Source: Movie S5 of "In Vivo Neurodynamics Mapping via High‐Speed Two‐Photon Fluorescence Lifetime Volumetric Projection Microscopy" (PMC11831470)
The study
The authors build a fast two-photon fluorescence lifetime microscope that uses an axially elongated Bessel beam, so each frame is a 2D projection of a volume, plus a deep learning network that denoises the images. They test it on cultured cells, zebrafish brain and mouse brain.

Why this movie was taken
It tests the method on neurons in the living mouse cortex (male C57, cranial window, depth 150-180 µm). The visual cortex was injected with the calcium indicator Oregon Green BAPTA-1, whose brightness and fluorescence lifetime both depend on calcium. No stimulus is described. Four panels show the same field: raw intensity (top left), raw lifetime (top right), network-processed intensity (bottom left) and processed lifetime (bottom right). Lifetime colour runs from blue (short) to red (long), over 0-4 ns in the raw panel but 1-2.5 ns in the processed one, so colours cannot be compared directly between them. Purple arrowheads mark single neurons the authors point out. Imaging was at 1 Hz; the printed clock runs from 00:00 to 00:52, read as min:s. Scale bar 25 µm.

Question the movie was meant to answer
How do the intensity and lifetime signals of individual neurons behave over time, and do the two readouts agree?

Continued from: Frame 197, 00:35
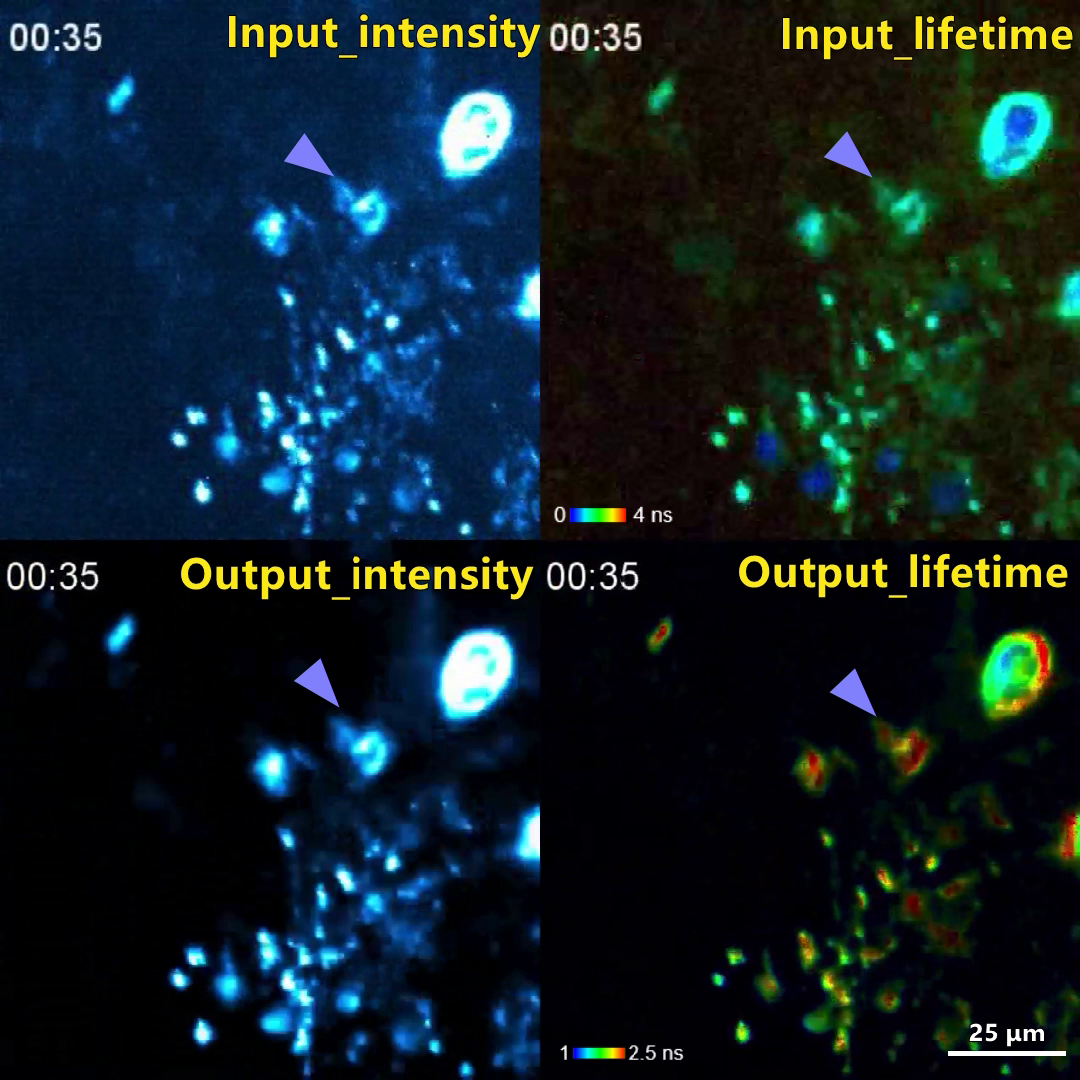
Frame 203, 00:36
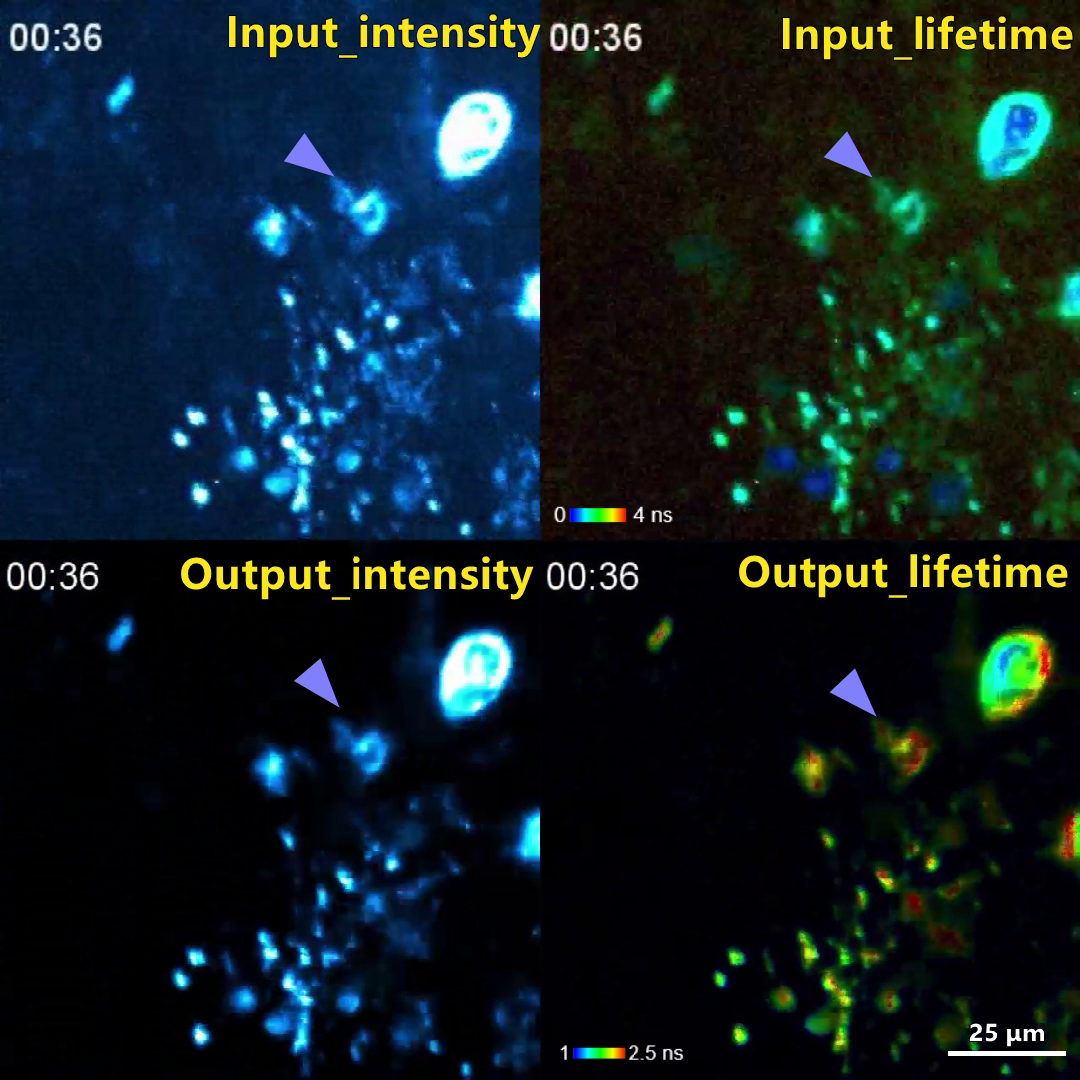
One of the four short-lifetime patches among the beads moves on its own: within one sample it shifts about 4 µm past a thin strand that stays put, while the other three and nearby beads barely move. Drift or scanning motion should have carried these neighbours too. My earlier note that the four patches move with the tissue therefore no longer holds for this one. It may be a cell in a small vessel, since a step this fast is too quick for a crawling microglial cell. A similar object could also have replaced it as depth changed, and one step cannot settle which.

The arrowed neuron keeps its raw ring, but its longer processed lifetime at 00:35 eases, as does its neighbour's. Raw brightness hardly changes while the processed panel dims field-wide, so calcium clearance is unsupported and the suggested rise looks weaker. In the large soma, longer-lifetime material increasingly crosses the dim centre, probably cytoplasm overlying the nucleus after a slight depth shift.

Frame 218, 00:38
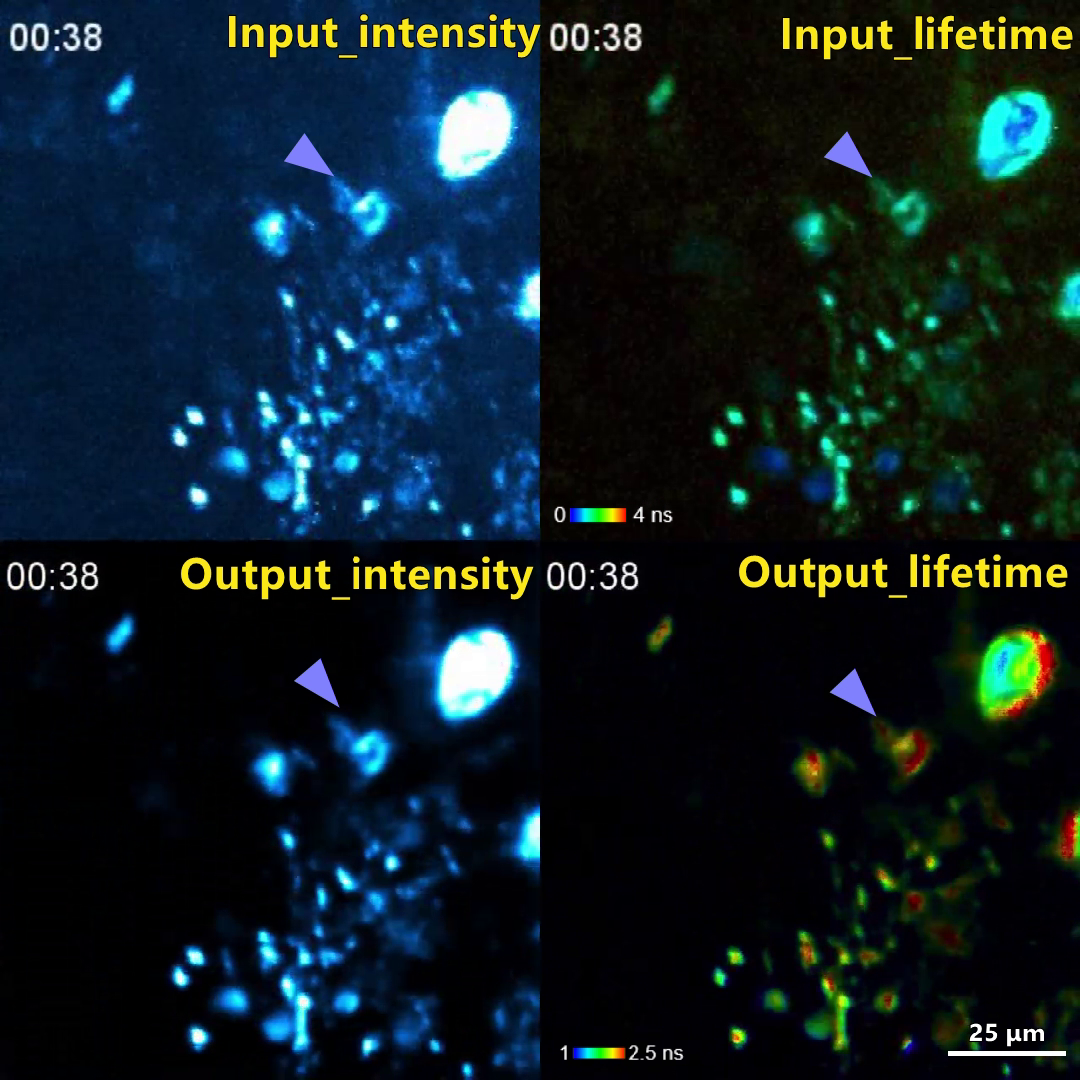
The large soma beyond the arrowed neuron now comes closest to a real agreement between readouts. By 00:37 its dim centre fills almost to rim brightness in raw intensity and stays filled at 00:38, while processed lifetime lengthens along one side of its rim. Calcium entry is possible, but the raw rim shows no clear lifetime rise, and the filling continues the earlier trend of brighter material crossing the centre. The raw lifetime map still shows a short-lifetime core, now narrower, so more cytoplasm projecting over the probable nucleus remains the better explanation.

The arrowed neuron keeps its ring without brightening in raw intensity. Its longer processed lifetime arises at 00:37 along with its neighbour and several beads, then partly eases in the neighbour, so a transient specific to this cell is unsupported.

Among the short-lifetime patches, the one beside the thin strand shifts about 2 µm and elongates at 00:38, while nearby patches barely move. It appears to come partway back toward the strand, which weakens simple passage through a vessel; a stalled blood cell or overlapping objects sampled at changing depth could explain it.

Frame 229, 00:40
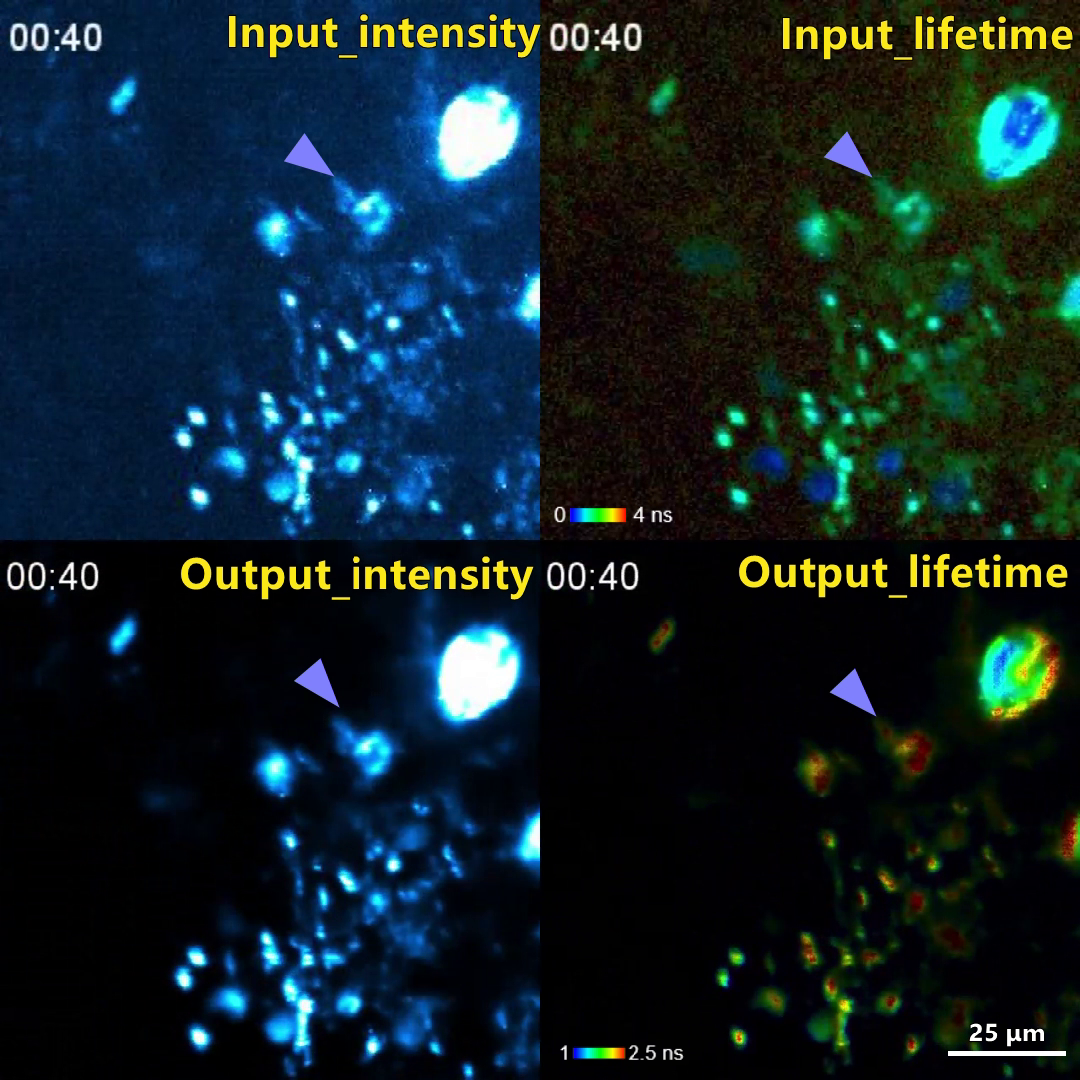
The large soma now parts company with the calcium explanation: its raw intensity stays filled, yet its processed rim lifetime eases by 00:39 and its raw short-lifetime core broadens by 00:40. Its outline also widens by about 1 µm, so slow drift through a wider level of the cell fits better. My 00:38 preference for overlying cytoplasm is weakened, because that should have kept masking the core. The probable nucleus may itself hold considerable dye with a shorter lifetime, though display saturation hides brightness differences.

In the arrowed neuron, processed lifetime eases at 00:39 and lengthens again over more of the soma at 00:40, while the ring's dim centre is essentially unchanged and its raw rim dims slightly. A small calcium rise is possible, but its neighbour and the edge cell lengthen and dim with it, and raw lifetime shifts even in background.

The patch that moved earlier now holds its place beside the strand, which argues against steady passage through a vessel. The isolated faint patch beyond the neighbour reappears in raw intensity and lifetime, supporting a weakly loaded cell or other real structure.

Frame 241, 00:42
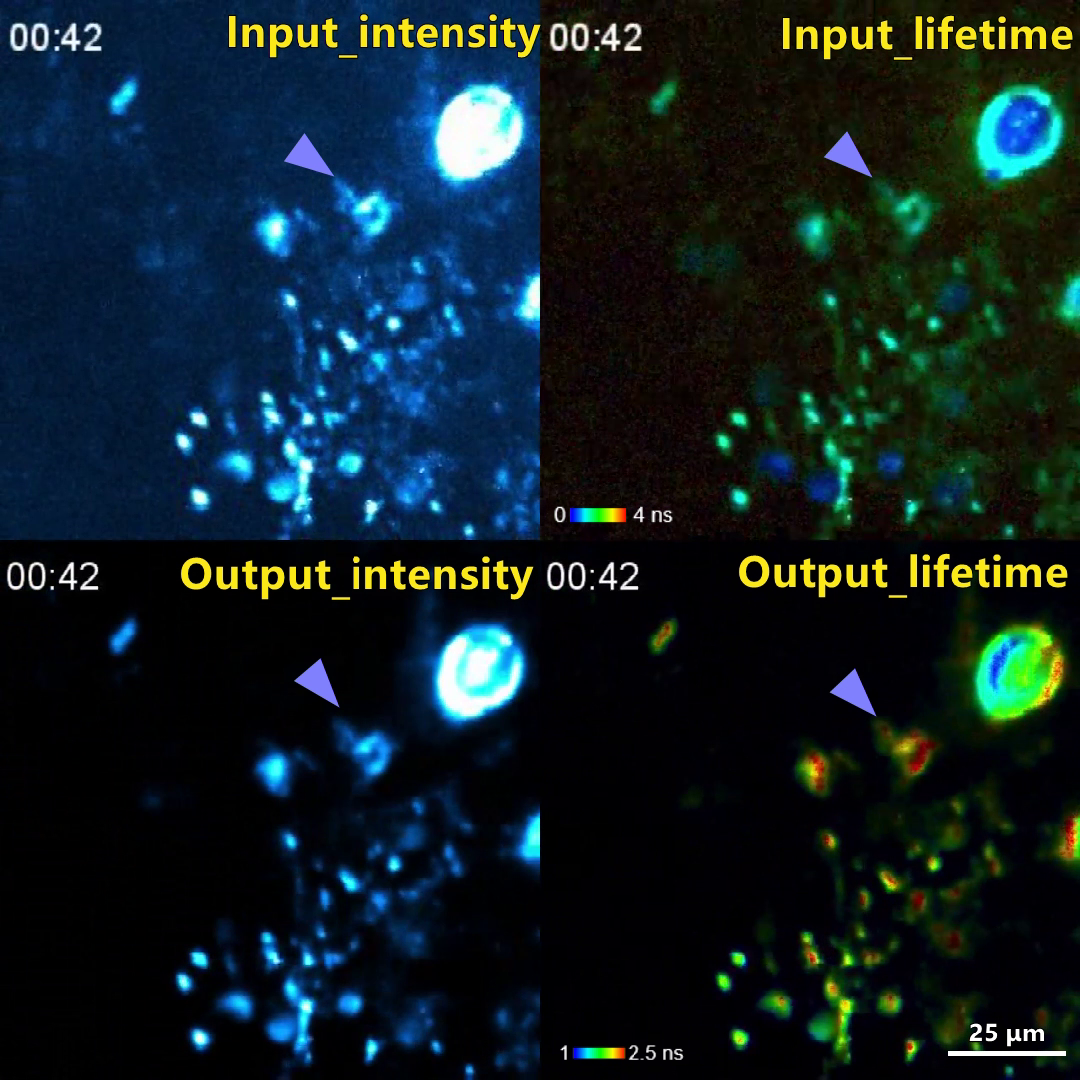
The large soma now shows two dye-filled compartments, which strengthens the idea that its probable nucleus holds considerable dye of shorter lifetime. From 00:41, less saturated processed intensity reveals a bright centre separated from the bright rim by a thin, dimmer band, and a faint arc marks the same boundary in raw intensity by 00:42. The raw short-lifetime core broadens and the rim closes around it, as slow drift toward the nuclear middle would produce. Lower nuclear calcium is possible, but the nuclear environment can also alter the dye's lifetime. The processed dimming is field-wide and much larger than any raw change, so it does not indicate calcium clearance.

The short-lifetime patch that stepped earlier creeps about 2 µm away from the strand by 00:42, while its companions stay almost still, so it is again moving on its own.

The arrowed neuron's dim centre becomes slightly clearer and its longer processed lifetime eases slightly. Clearance after a small rise is possible, but raw lifetime shows no clear fall. Its neighbour reads shorter at 00:41, then longer at 00:42 with only a few per cent more light and a slightly shorter raw lifetime, so its readouts still disagree.

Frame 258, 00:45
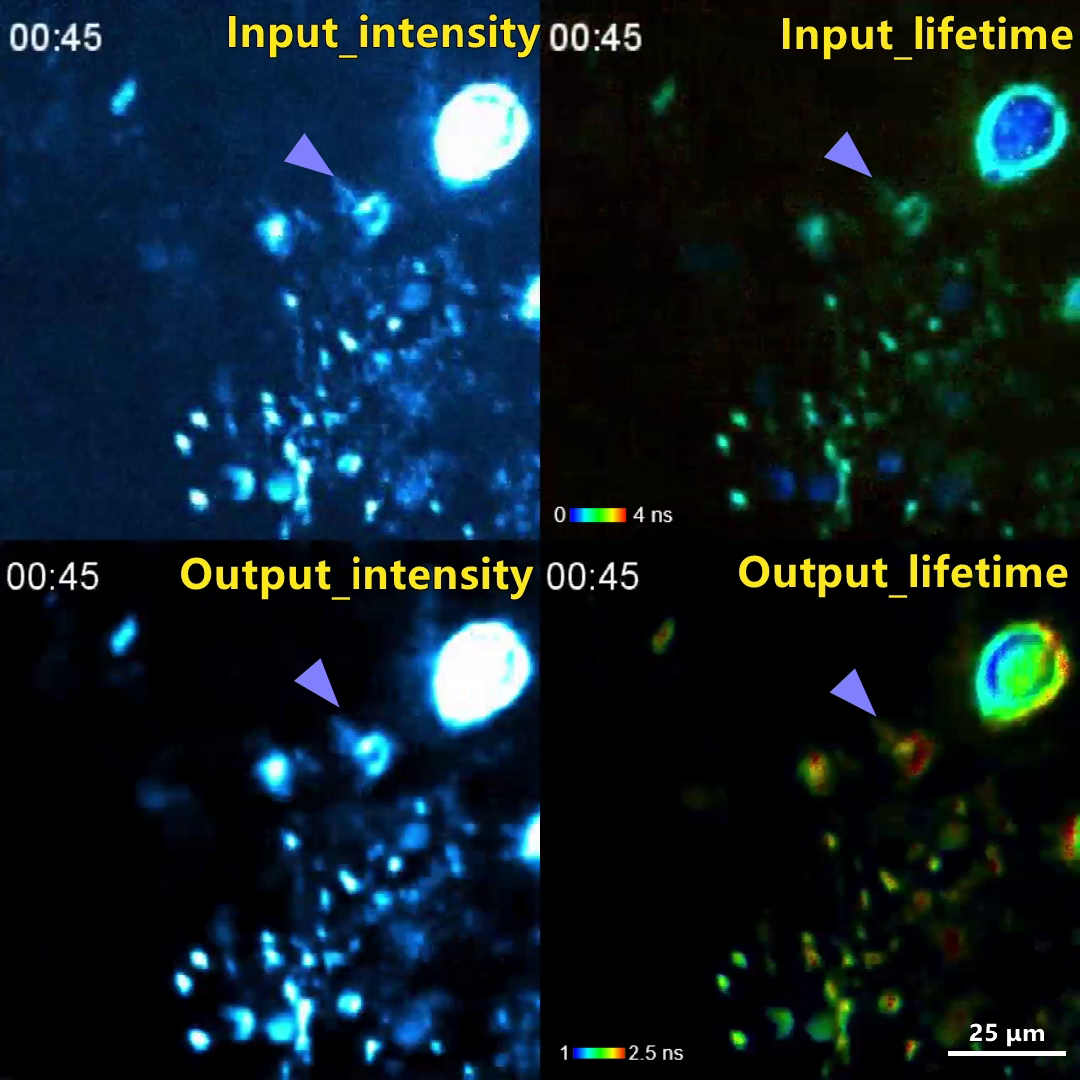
The large soma beyond the arrowed neuron stays organised as a cytoplasmic rim around a probable nucleus while its outline lengthens by about 2 µm. Its raw short-lifetime core enlarges beneath a sharper rim. Slow drift could bring in more of the cell, but the arrowed neuron and its neighbour keep their positions and sizes meanwhile, so real swelling of this one cell is also possible. The processed map gives the core a longer centre bounded by a short-lifetime band, which raw lifetime does not support, so I would not read this as separate nuclear calcium zones.

The same short-lifetime patch that left the strand at 00:36 moves again, about 3-4 µm farther from it by 00:44, and becomes notched, while its companion holds still. A cell lodged or squeezing in a small vessel is possible, but depth-dependent overlap remains an alternative.

The arrowed neuron keeps its ring, and its processed lifetime stays long and nearly constant. The lengthening at 00:43 and easing at 00:44 belong to its neighbour and the edge cell, without a raw intensity counterpart, so a synchronous calcium transient is unsupported.

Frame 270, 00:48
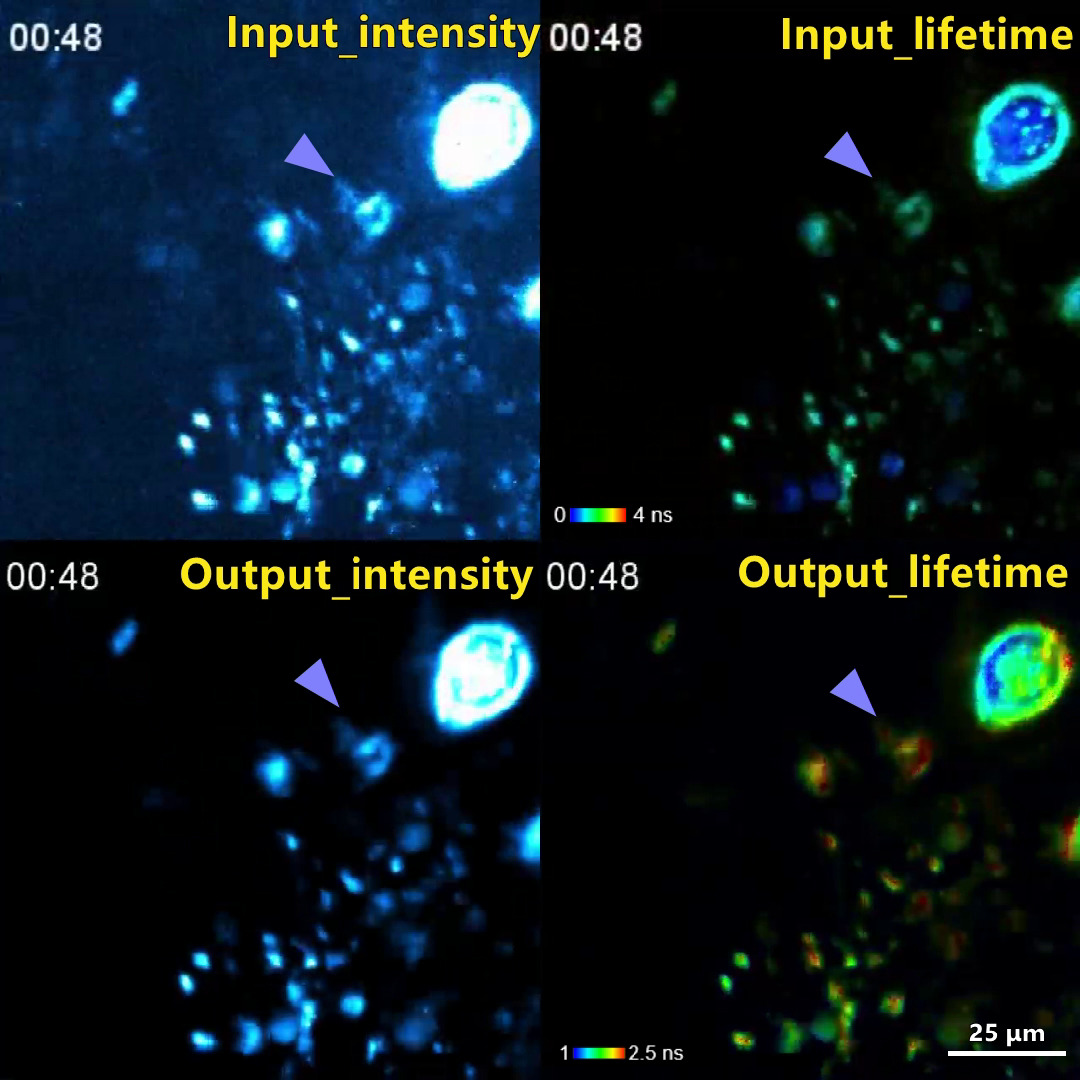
The large soma keeps its two-compartment layout. At 00:46, less saturated processed intensity again separates a bright centre from the rim, with an especially bright spot in the centre. Several longer-lifetime specks inside the raw short-lifetime core become larger and more numerous by 00:46 and remain at 00:48. They could be nuclear substructure, such as a nucleolus, or overlying cytoplasm, but detector saturation in so bright a cell could also distort the lifetime. The processed dimming and partial recovery again lack a raw counterpart, so they do not indicate calcium clearance.

The notched short-lifetime patch jumps again at 00:48, about 3 µm farther from the strand and alongside its companion, and looks rounder, while nearby structures move 1 µm or less. Repeated steps by this one object, with pauses between, favour something that can move independently, perhaps a blood cell in a capillary, over a fixed cell, though changing overlap remains possible.

The arrowed neuron's ring persists, and its processed lifetime eases slightly by 00:48. Its neighbour's processed lifetime peaks at 00:47 and then falls back, while its raw brightness barely rises and its raw lifetime shortens, so no convincing transient occurs.

